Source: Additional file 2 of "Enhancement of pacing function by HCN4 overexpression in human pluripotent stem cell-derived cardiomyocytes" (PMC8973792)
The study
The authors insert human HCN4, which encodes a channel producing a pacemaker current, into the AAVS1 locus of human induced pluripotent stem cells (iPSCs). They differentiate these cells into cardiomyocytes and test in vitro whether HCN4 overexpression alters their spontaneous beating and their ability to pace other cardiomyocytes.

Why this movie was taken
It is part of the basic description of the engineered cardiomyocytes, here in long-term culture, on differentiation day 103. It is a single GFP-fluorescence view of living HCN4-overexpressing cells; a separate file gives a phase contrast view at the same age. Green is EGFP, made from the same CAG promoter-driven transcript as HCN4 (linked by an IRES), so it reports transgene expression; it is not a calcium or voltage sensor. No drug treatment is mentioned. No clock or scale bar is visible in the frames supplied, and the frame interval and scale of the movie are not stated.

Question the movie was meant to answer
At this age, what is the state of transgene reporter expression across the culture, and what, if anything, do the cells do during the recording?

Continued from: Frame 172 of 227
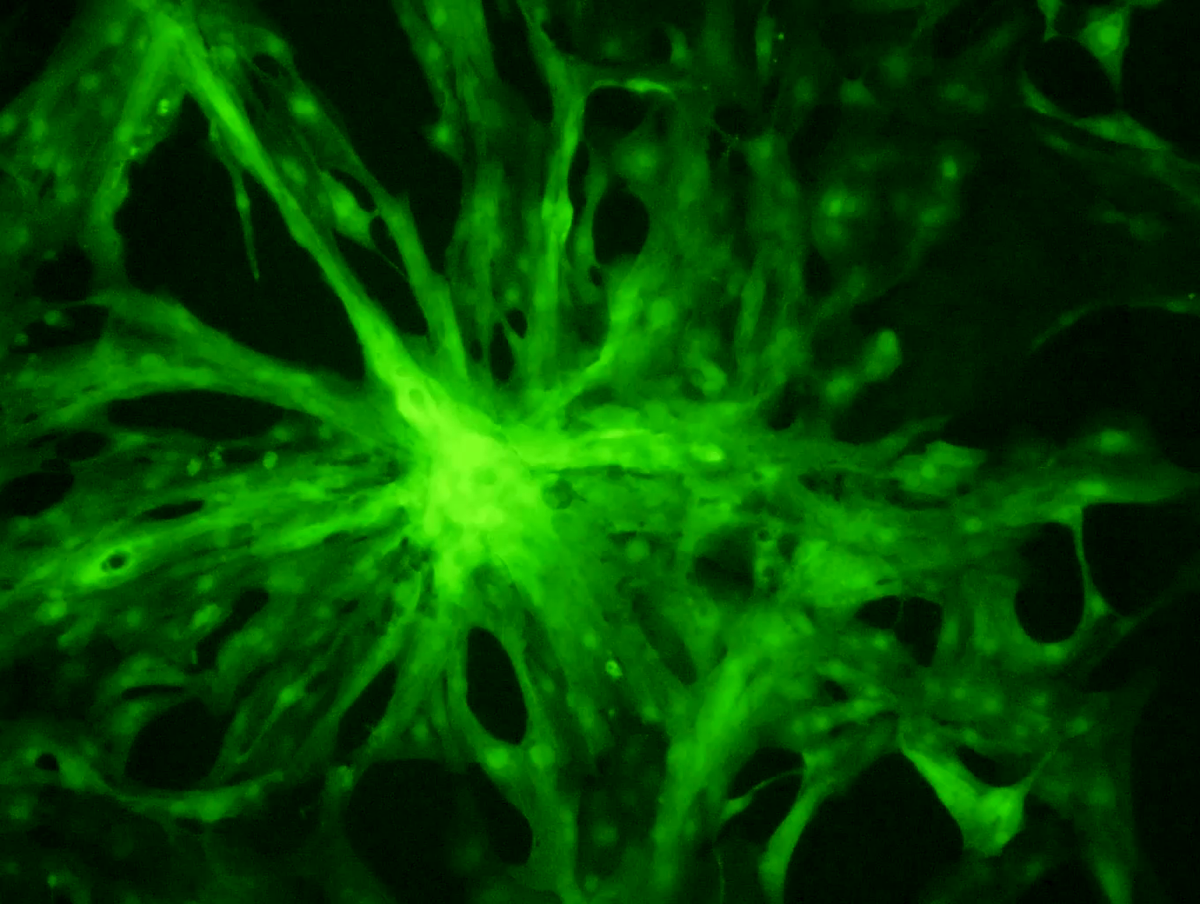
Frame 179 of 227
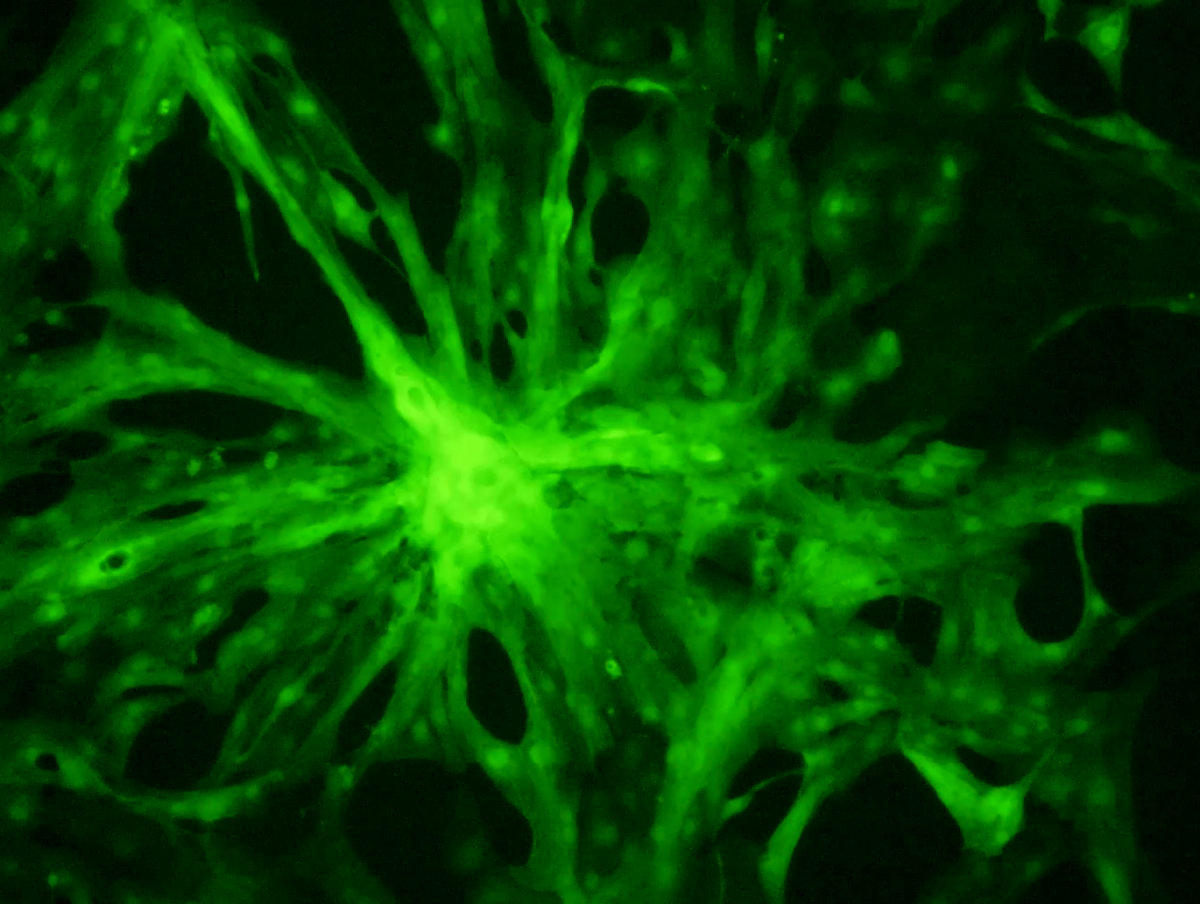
The fourth contraction develops toward its peak. By frame 174 the bright cell in the thick bundle has moved about twice as far toward the hub as at onset, and the small rounded cell among the strands has been pulled in to the same extent as in earlier beats. The layered cells are still shifted outward but have begun to return.

Equal excursions from beat to beat indicate that the network develops a similar amount of shortening each time, so there is no sign of fatigue, alternation between strong and weak beats, or loss of coupling over these cycles. After frame 174 the recording repeats one image, so it cannot show when peak force ends.

EGFP stays steady in hub and bundles while they shorten.

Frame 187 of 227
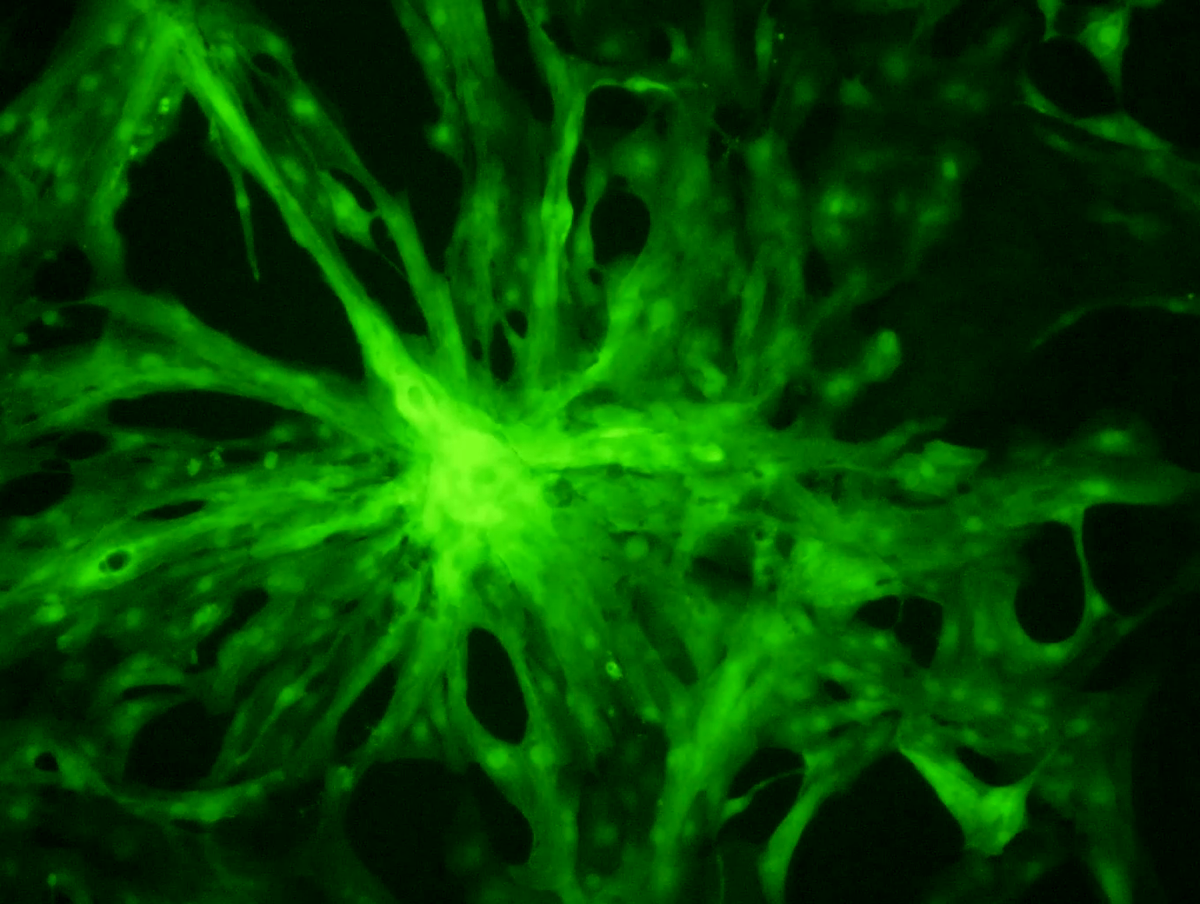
The network relaxes from its fourth contraction. At frame 181 the bright cell in the thick bundle is at its farthest pull toward the hub, although the layered cells have already returned; by frame 187 the bright cell has moved most of the way back and the small rounded cell among the strands is nearly in place.

The hub swings slightly past its resting position and the layered cells overshoot toward it, as in the earlier relaxations. The same order each time, with the layered region letting go first and the bundle after it, makes a fixed difference in timing or loading more likely than random variation. Calcium imaging would be needed to tell late excitation from slow calcium removal.

EGFP neither rises nor fades in hub or bundles through the cycle.

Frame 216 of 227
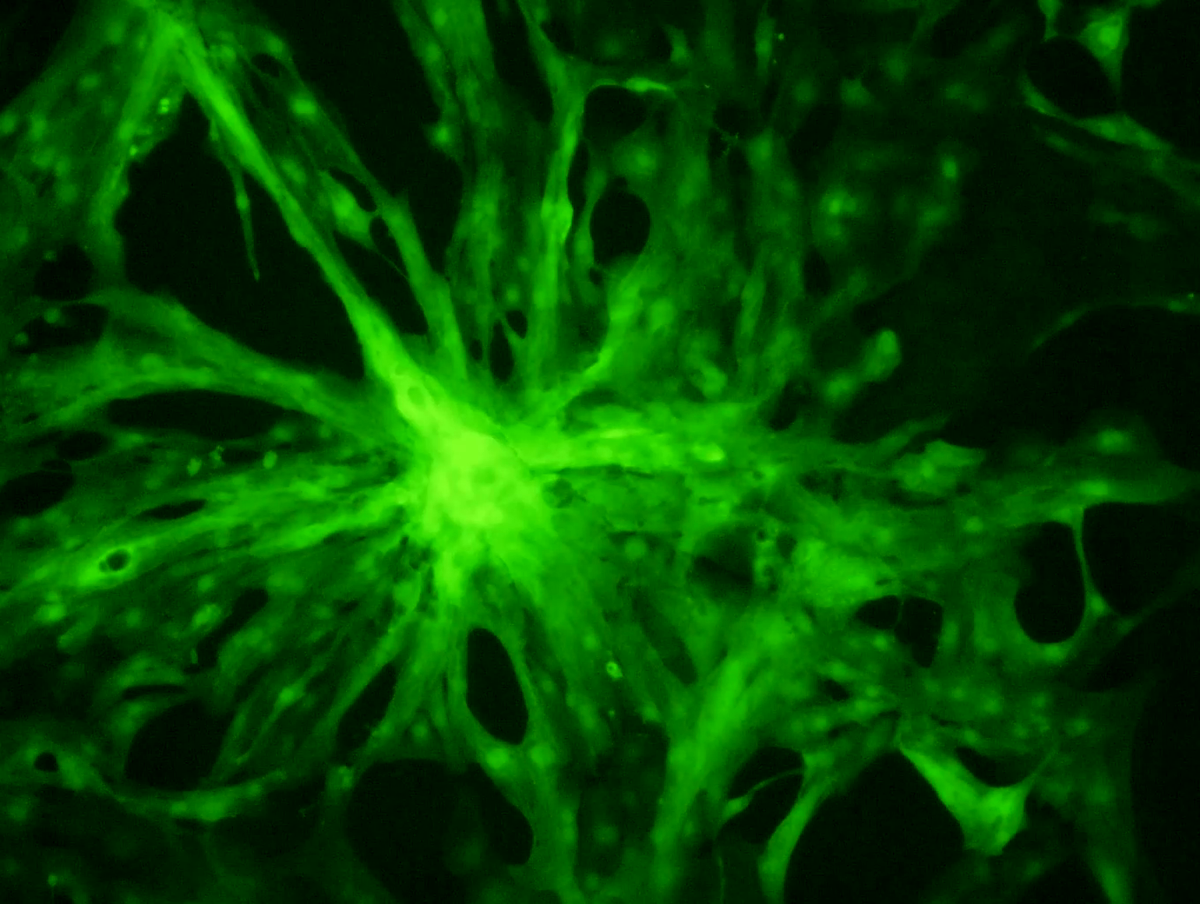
The network finishes relaxing and rests again. The layered cells and the hub are almost back in place by about frame 194 to 200, and through frame 216 they, the thick bundle and the branching cell farther out hold position.

This is the fourth diastole to follow a contraction. Restoring the same resting layout each time shows that the bundles behave elastically and that their adhesions hold. Differences in the clefts around the layered cells early in the interval belong to the end of the relaxation; they do not need a separate group of cells twitching out of time with the rest.

EGFP stays steady, so the reporter persists without showing whether HCN4 drives the rhythm.

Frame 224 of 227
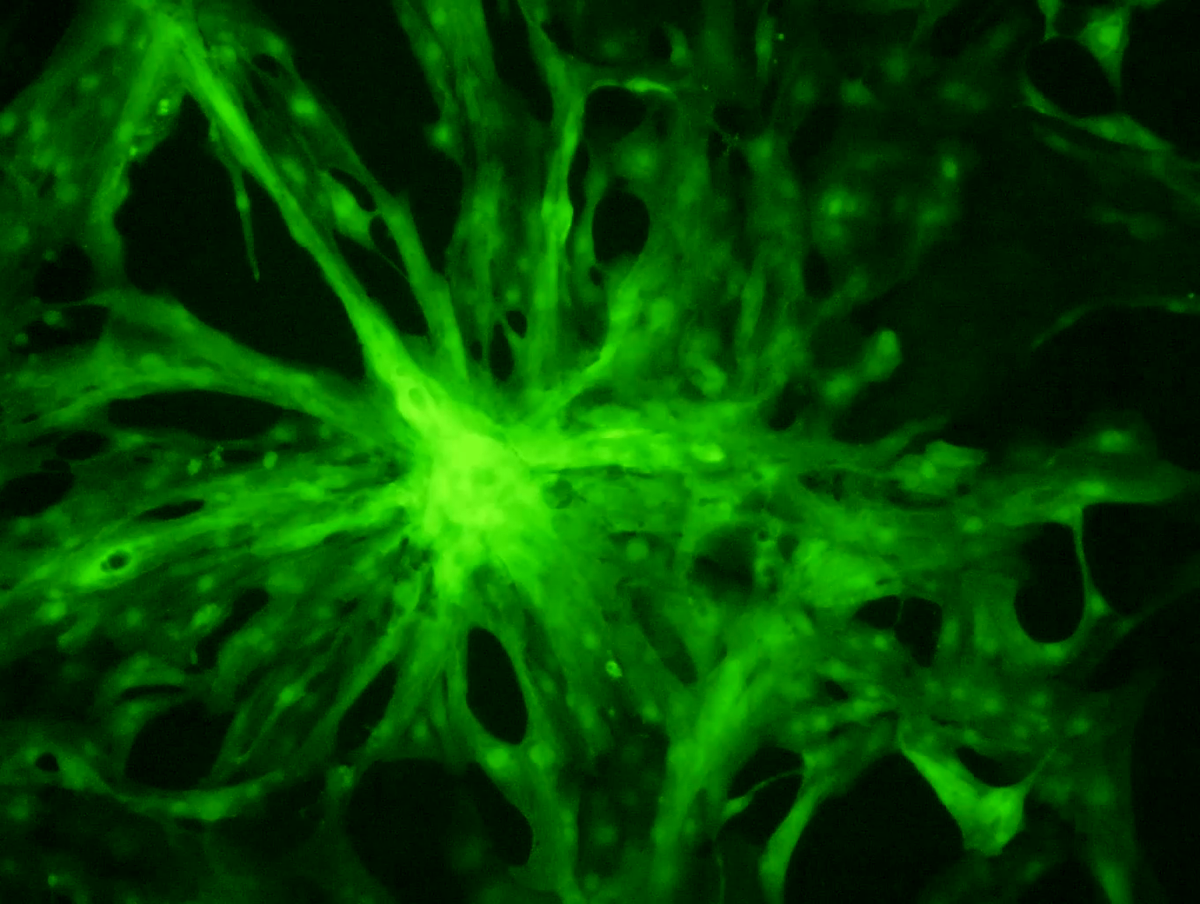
The network contracts a fifth time, with movement first seen at frame 219, 51 frames after the fourth onset. The beat has kept an almost constant interval for four cycles, as expected of a culture paced by one dominant source or by cells locked together through gap junctions.

The layered cells again shift outward, the outlying bundle moves in, and the thick bundle starts to draw the bright cell toward the hub. The pattern of displacement is much the same as in the earlier beats, so the cells still respond as one coupled network with fixed differences in local timing.

EGFP remains steady in hub and bundles. At day 103, cells that retain the reporter belong to a network that still excites and contracts, though this single recording cannot tell how much of that rhythm HCN4 supplies.

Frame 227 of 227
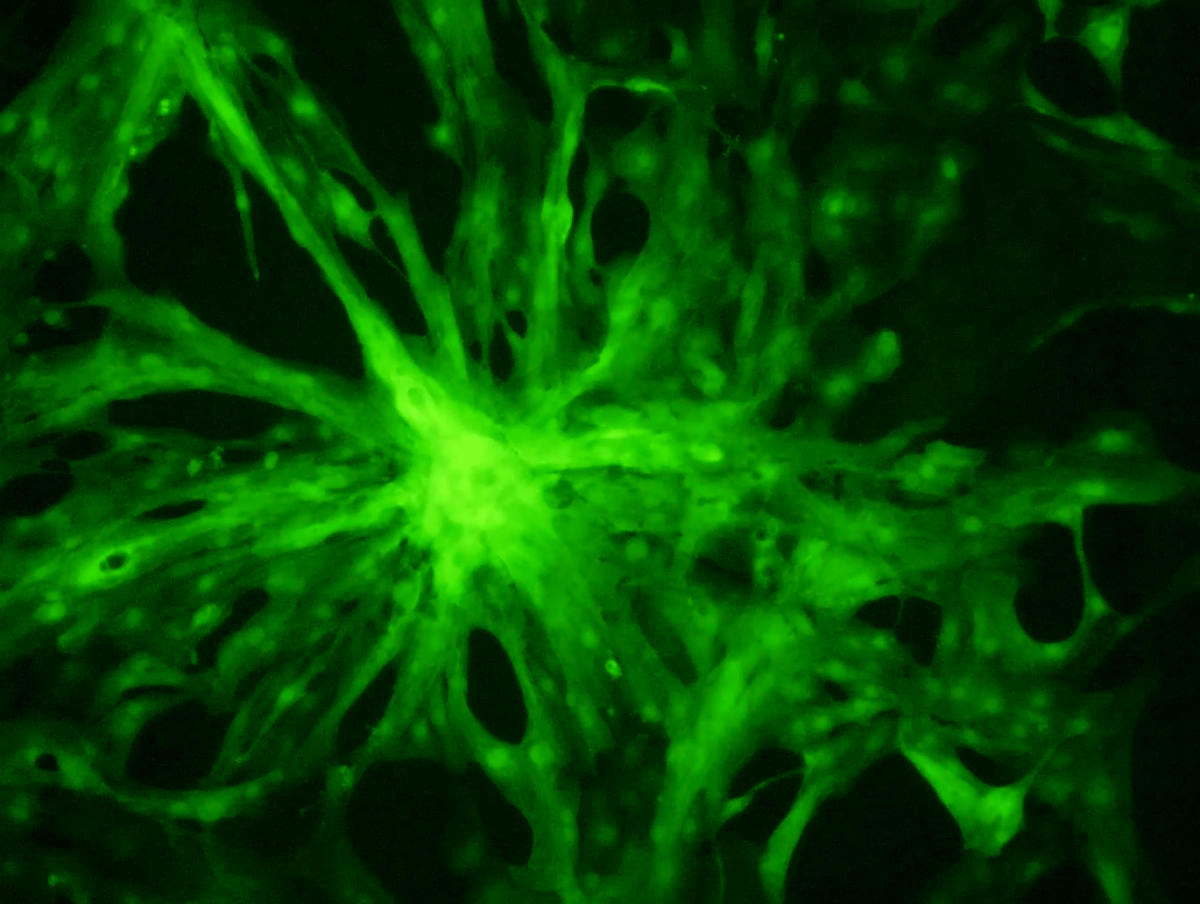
The recording ends with the network still contracting. By frame 226 the bright cell in the thick bundle has been drawn more than twice as far toward the hub as at the start of this beat, and the small rounded cell among the strands has followed, while the layered cells stay shifted outward. Relaxation from this fifth beat is not recorded.

Over the whole movie, contractions began at frames 14, 67, 117, 168 and 219, each with nearly the same pattern of pull. The culture is therefore beating spontaneously and regularly, with shortening so small that the bundles almost seem to stand still. EGFP is retained in cells across most of the culture. HCN4 comes from the same transcript, but spontaneous beating also occurs without the transgene, so its current and its influence on the rate need electrical recording, an HCN blocker or comparison with parental cells.

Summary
These iPSC-derived cardiomyocytes express HCN4 and EGFP from one transcript. In pacemaker cells, HCN4 carries inward current after repolarisation, moving the membrane toward the next action potential; calcium entry then triggers sarcomere shortening, and gap junctions spread excitation. EGFP reports only the transgene.

At day 103, cells across most of the culture contain EGFP and form bundles converging on a dense hub. The network beats regularly. Contractions begin at frames 14, 67, 117, 168 and 219, about 51 frames apart; the first four relax by roughly 30 frames after onset, with rest before the next, and the recording ends during the fifth. The largest shifts are about 0.3% of the field width and most are far smaller, so the beat is easily missed by eye. Layered cells beyond the thick bundle move outward first; the bundle then draws its cells toward the hub and relaxes later. The frame interval is not given, and a new camera image appears only about every six frames.

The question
The movie answers both parts, within limits. EGFP is retained in cells across most of the culture and stays steady. The slight overall dimming, about 3%, is at least as large in cell-free gaps as in bright cells, so it is not reporter being switched off. Layering, focus and a hub near the display ceiling prevent ranking expression per cell. The companion phase contrast view of the same field shows that some very dim areas hold cells, so not every cell expresses the reporter strongly.

The cells contract spontaneously as a network. About 70% of the trackable culture moves at each onset, in nearly the same pattern each time, and the phase contrast view shows the same pattern at the same spacing. If the file plays in real time at 25 to 30 frames per second, the rate would be about 29 to 35 beats per minute, but that is a guess. HCN4 current and the ability to pace other cells are not tested here.

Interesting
1. The beat is regionally staggered. The layered cells move outward early and inward late, while the thick bundle peaks about two camera images after them. Delayed excitation, slower calcium removal or unequal mechanical load could each do this. The sequence repeats in all four complete beats; its cause is uncertain. In other iPSC-cardiomyocyte sheets contraction waves start from multiple sites (PMC7511828). Fast calcium or voltage imaging together with motion tracking would separate the explanations.

2. Reporter level varies, and a sheet of cells beyond the hub is almost dark. These could be non-myocytes, thin cells, or cells that silenced the transgene; in other work some AAVS1 transgenes were silenced during cardiomyocyte differentiation (PMC7401084), while fluorescent protein reporters persisted (PMC10876724). In phase contrast, reporter-poor areas also move less than bright ones, but bright areas are thicker too. Troponin and HCN4 staining, with sorting of bright and dim cells, would test it.

3. Bundles converge on a dense hub. Long-term contraction may have gathered the cells, or the hub may be a remnant of a plated aggregate; in other cultures, co-cultured pre-epicardial cells consolidated cardiomyocytes into dense, connected aggregates (PMC8370973). The layout is certain, its cause is not. Earlier time-lapse, laser cutting and myosin inhibition during culture would help.

